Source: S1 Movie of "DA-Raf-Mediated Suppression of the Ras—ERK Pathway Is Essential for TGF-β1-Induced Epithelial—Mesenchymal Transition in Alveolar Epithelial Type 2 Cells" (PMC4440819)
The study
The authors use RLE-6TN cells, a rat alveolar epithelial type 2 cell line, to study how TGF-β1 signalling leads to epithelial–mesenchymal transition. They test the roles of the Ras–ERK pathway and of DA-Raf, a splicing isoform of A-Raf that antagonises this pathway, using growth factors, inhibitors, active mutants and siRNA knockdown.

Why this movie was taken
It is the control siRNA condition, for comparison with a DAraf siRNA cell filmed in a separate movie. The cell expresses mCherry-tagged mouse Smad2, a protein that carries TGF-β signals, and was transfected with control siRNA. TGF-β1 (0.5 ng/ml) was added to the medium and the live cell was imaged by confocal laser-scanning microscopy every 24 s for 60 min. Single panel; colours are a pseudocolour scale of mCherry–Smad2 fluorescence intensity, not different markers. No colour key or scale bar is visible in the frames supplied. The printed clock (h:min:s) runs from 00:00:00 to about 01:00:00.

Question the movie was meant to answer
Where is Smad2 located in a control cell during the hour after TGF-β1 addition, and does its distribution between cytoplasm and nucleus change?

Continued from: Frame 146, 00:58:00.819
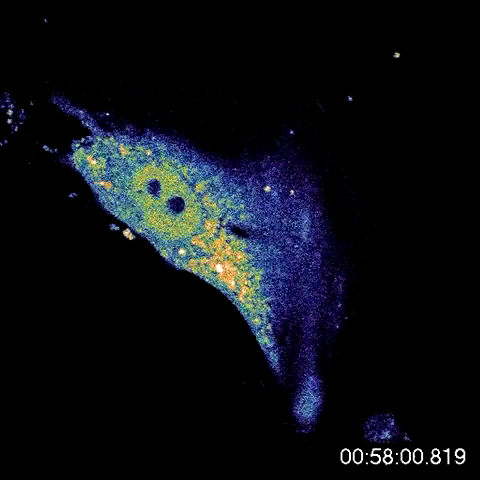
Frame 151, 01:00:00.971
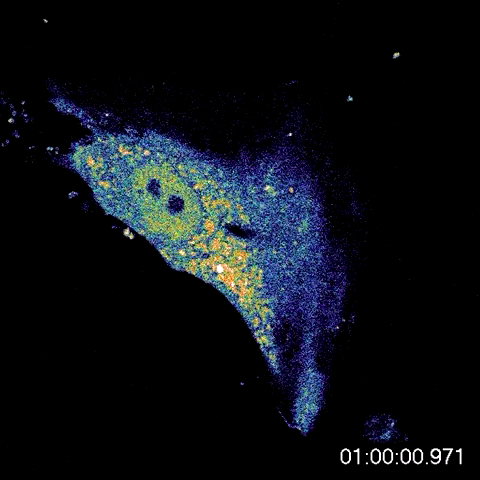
Smad2 ends the hour modestly enriched in the nucleus. From 58:00 to 59:36 focus varies little, and the nucleoplasm stays a smooth pool richer than the adjacent diffuse cytoplasm and still edges up slightly, so no final balance has clearly been reached. At 1:00:00 the nucleus dims as the lamella brightens, the slot widens and the nucleoli shrink slightly, so the section has probably dropped rather than export begun. Even here the nucleoplasm remains richer than the smooth cytoplasm beside it, whereas the low section at 13:12 showed clear exclusion.

This control cell therefore shifts Smad2 gradually into the nucleus, from within the first ten minutes to the end and without a clear pause, while much stays cytoplasmic, including the anchored perinuclear spot. That fits TGF-β signalling with DA-Raf intact, but one cell without an untreated comparison cannot prove the cause or DA-Raf's role.

The tail tip grows a thin arc at 58:24, loses it by 58:48, becomes more pointed and shows a new side rim at 1:00:00, probably continued ruffling without lasting advance.

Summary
Smad2 shuttles between cytoplasm and nucleus. In other cells, TGF-β receptor phosphorylation lets it pair with Smad4 and stay in the nucleus. At 00:00 this control cell keeps mCherry–Smad2 largely out of the nucleus. The nucleoplasm is level for about five minutes, gains detectably by about 9 minutes and then rises steadily, with no clear plateau. It matches the neighbouring diffuse cytoplasm at about 41–44 minutes and is modestly richer from about 51 minutes to the end. On the uncalibrated display scale the nucleus-to-cytoplasm ratio goes from about 0.2 to 1.3. The nucleoli stay Smad2-poor, and patchy perinuclear pools stay brightest. The likely cause is phospho-Smad2 retention, but the reporter shows location only. Meanwhile the blunt rear retracts, the nucleus creeps toward the lamella by about a third of its length, and the margin opposite the concave edge draws in. The Smad2-free slot in the lamella shortens by more than half, and the tail tip and outermost lamella ruffle without lasting advance. Most abrupt changes in lamellar signal were focus shifts, not Smad2 flow.

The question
Smad2 starts mainly cytoplasmic, and its distribution does change: it becomes evenly shared and then modestly nuclear-enriched, while much stays in the cytoplasm. The movie answers clearly for this cell. The frame at 00:00 shows exclusion, 20:48 a partly filled nucleus, 41:36 equality, and 1:00:00 a nucleus richer than the diffuse cytoplasm beside it. Comparing similar focal planes (13:12 with 1:00:00; 9:12, 36:24, 43:36 and 53:36) argues against focus as the cause. Exact ratios are less certain because the display is pseudocoloured and the focus drifts. In the companion DA-Raf siRNA movie the nucleus still looks clearly Smad2-poor at one hour, despite some rise. One cell per condition, with no untreated control, cannot establish TGF-β1 dependence or DA-Raf's role.

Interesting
1. Nuclear gain starts within ten minutes and is still going at one hour, slow compared with the seconds-scale refocusing around it. Tagged SMAD2 in mouse fibroblasts peaked at about 66 minutes on average (PMC6440972), so this cell may not have peaked. A slow build-up could reflect limited receptor activation or Smad4 pairing, with the reporter's expression level also contributing. I'm confident of the steady rise, not of its cause. Test with z-stacks of many cells, longer filming, phospho-Smad2 time courses, and a receptor inhibitor added midway.

2. One intense perinuclear spot lasts the hour and moves with the nucleus as the cell creeps, so it is anchored to the cell body rather than the substrate. It could be an overexpression aggregate, a lysosome, or Smad2 on endosomes. I'm confident that it persists, not of its identity. Test with FRAP, endosome and lysosome markers, and endogenously tagged Smad2.

3. The rear retracts and the nucleus moves forward while the lamella barely advances and gaps in it close. This could be ordinary migration or an early TGF-β effect on contractility; the movement is clear, the cause unknown. Test with untreated cells, actin and myosin reporters, and ROCK inhibition.

